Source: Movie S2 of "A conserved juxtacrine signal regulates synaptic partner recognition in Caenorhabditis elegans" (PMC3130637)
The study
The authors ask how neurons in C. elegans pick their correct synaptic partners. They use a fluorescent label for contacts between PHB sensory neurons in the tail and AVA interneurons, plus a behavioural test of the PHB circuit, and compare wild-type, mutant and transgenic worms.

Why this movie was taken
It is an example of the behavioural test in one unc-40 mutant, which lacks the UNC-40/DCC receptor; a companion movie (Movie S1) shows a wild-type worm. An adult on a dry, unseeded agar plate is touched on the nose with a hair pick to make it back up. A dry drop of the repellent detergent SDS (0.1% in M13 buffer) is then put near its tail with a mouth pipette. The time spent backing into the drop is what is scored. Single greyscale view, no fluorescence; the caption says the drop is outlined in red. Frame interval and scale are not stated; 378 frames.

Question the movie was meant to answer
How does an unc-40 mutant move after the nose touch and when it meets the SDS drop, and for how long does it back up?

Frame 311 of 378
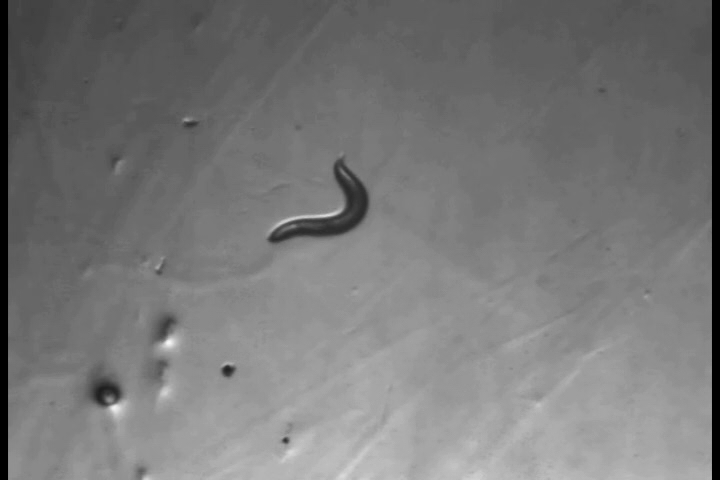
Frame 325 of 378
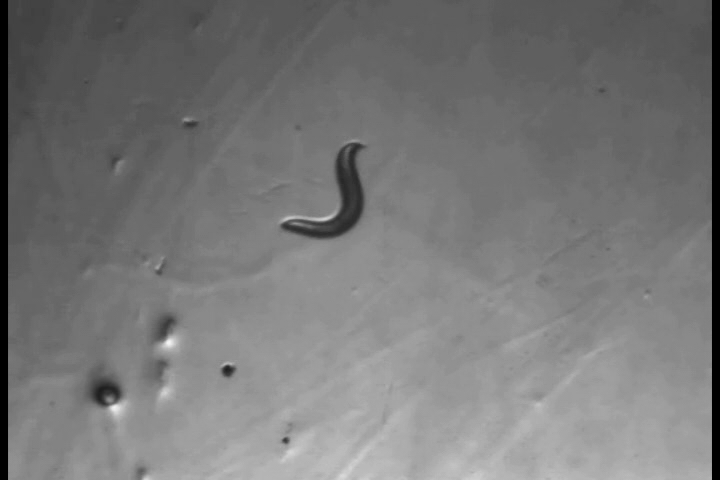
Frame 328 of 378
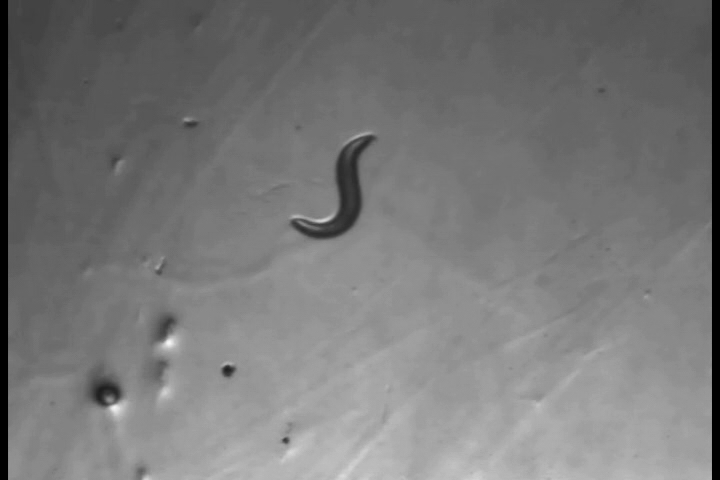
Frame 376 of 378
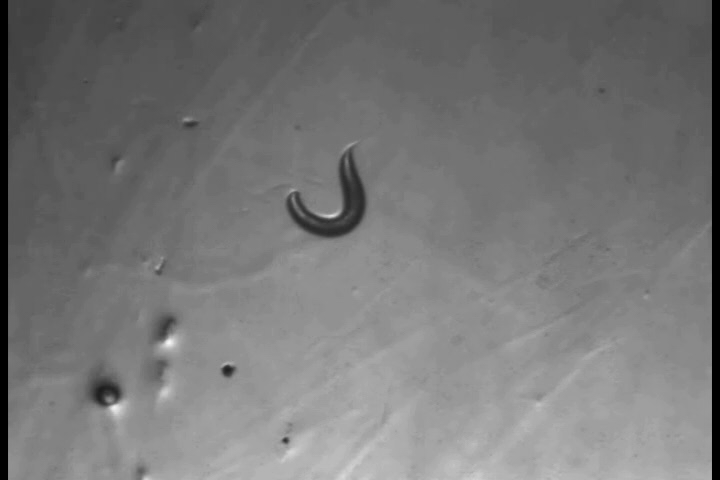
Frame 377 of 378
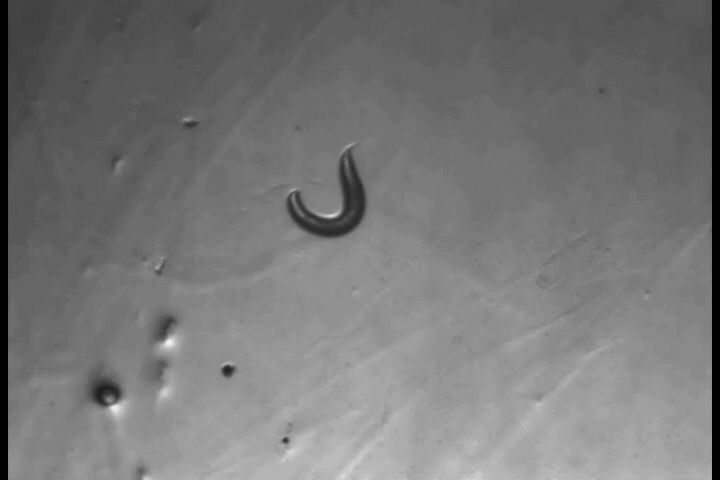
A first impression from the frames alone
The nose crawls forward inside the former patch without recoiling, suggesting little effective SDS remains. Seen: when backing ends, the nose is still within the area last outlined. It then advances and curves to about the patch's upper edge with no new reversal. Established: ASH and other head neurons drive avoidance of SDS. Inference: the forward crawl acts as an accidental dose test. It suggests late residual SDS was weak at the nose, which makes ASH-sustained backing less likely and raises the possibility that the dose at PHB was also falling during the long retreat. The notes treat residual SDS at the nose as a possible drive but do not use this crawl as a test of it.

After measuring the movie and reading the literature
Worm's nose creeps briefly through detergent patch
In one movie of one mutant worm, the nose moves about a quarter of a body length forward through a spot where detergent had soaked in, without pulling back, but only for about a second on its way out and after long prior contact, so it does not show that the detergent had weakened.

Does a worm's nose creeping through an old detergent patch show that the detergent had weakened? The decisive tests (a buffer drop, a naive head on a patch of the same age, a head test of this mutant, a concentration marker) cannot be run here. There is one event, in one worm.

The event is real. The plate does not drift, so the last outline can be laid over later frames. The nose is inside it from frame 257 to 372, and after the retreat the worm moves forward without a new reversal before the movie ends. The first reading needs correcting. Midline sliding shows backing until about 341 and forward movement from about 342-344, not 334; the tail tip agrees, moving 41 px forward by 378. Travel is a quarter of a body length, with the head curling up. The nose nears the edge steadily, 25 px inside at 346 and 4 px at 364, and is outside by 376. Forward movement within the patch lasts 20-30 frames.

The frame rate is unstated. The wild-type tail is in its patch about 20 frames, which fits the paper's 0.7 s mean at about 30 frames per second (inference). The crawl then lasts under about a second. Wild-type head responses in dry-drop tests averaged 1.2 s for glycerol, and heads meeting SDS reverse only the majority of the time. One short non-response says little about dose.

Nor is the test clean. The nose had been in the patch about 85 frames while the worm backed. That backing fits a head response, but it did not speed up on nose entry (1.87 to 1.80 px/frame), so it is no evidence for one, and mildly favours the weak-SDS reading. Adaptation, a head defect, or a normal end to the retreat would look alike.

Other evidence on dose is mixed. The film is gone by about frame 200, but absorption is intended. Tails respond similarly to 3.4 and 0.6 mM SDS, so moderate dilution should still act, at least there. The wild-type tail stops in a dry margin about 100 frames after deposition; this patch was about 265-295 frames old, so later loss is not excluded. Falling dose cannot explain the mutant's failure at first tail entry, about frame 130 with film present.

The passages and Fig. 5 of the source paper report backing time only. The wild-type movie cannot test the crawl: no nose enters the patch in sampled frames. Crawling on through a drop is already a scored outcome. I judge it, at about 75%, an ordinary end of a reversal: a real observation, an unsupported inference, and a reminder that patch age is uncontrolled in long retreats.

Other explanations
1. SDS at the nose too weak to act (first reader), about 12%. For: the liquid film is gone by about frame 200 (brightness stable and smooth from 202), 57 frames before nose entry; diffusion into agar is expected; no speed change on nose entry. Against: absorption is how the dry drop is meant to work and is not removal; tail responses to 0.6 and 3.4 mM SDS are similar (0.1% is about 3.5 mM), so about six-fold dilution should still act, at least at the tail. In Movie S1 the wild-type tail stops in an already dry margin about 100 frames after deposition (drop seen at frame 36, entry about 138), but that patch was less than half the age of this one, so it does not exclude later loss. Falling dose cannot explain why the mutant failed to stop at first tail entry (about 130, film present).
2. Head sensory adaptation, about 6%. For: prior exposure is measured. Against: no neural data; I could not open the ASH adaptation paper (PMC544906).
3. unc-40 also weakens head avoidance, about 5%. For: whole-animal likely null (e271), no head test in the passages read. Against: this worm backs at length; the group tail defect is rescued from PHB, which says nothing about the head.
4. SDS edge differs from the drawn outline, about 2%. The outline follows the film at 109-140, but spread of SDS in agar is invisible.
ASH-sustained backing is neither weakened nor supported: backing continued for the nose's first 85 frames in the patch, without speeding up.

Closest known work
PMC5584987 (opened), the nearest: head and tail dry-drop tests with SDS. Same: a worm that continues forward through a dry drop with its head in it is a scored outcome (failure to respond), and wild type usually, not always, reverses. Differs: worms enter drops head first from outside; here a mutant is already inside after backing. What is left as new: only this one incidental example.
PMC2996360 (opened): dry-drop head delay about 1.2 s to glycerol. Differs: other repellent.
PMC5942785 (opened): same backing assay and absorption; no head test in the passages read.
PMC5307315 (opened): PHA/PHB calcium response to 1% SDS; summarises Hilliard 2002 on head-tail integration, which I did not open.
PMC11559607 (opened): SDS assay in both sexes; no patch-ageing test in the passages read.
PMC544906: not in the collection.

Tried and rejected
Drift or splice as the cause: rejected. The first nose tracker was unreliable on the curled head and was replaced by a midline method. A speed change on nose entry was looked for and not found, which does not help my reading. Automatic wild-type patch occupancy was contaminated by the red outline, so entry and exit were read by eye. Patch brightness at about frames 140-190 is unusable because the pipette crosses the area. A second hair touch at about 174-186 is undecidable: the hair is near the nose in projection but out of focus.

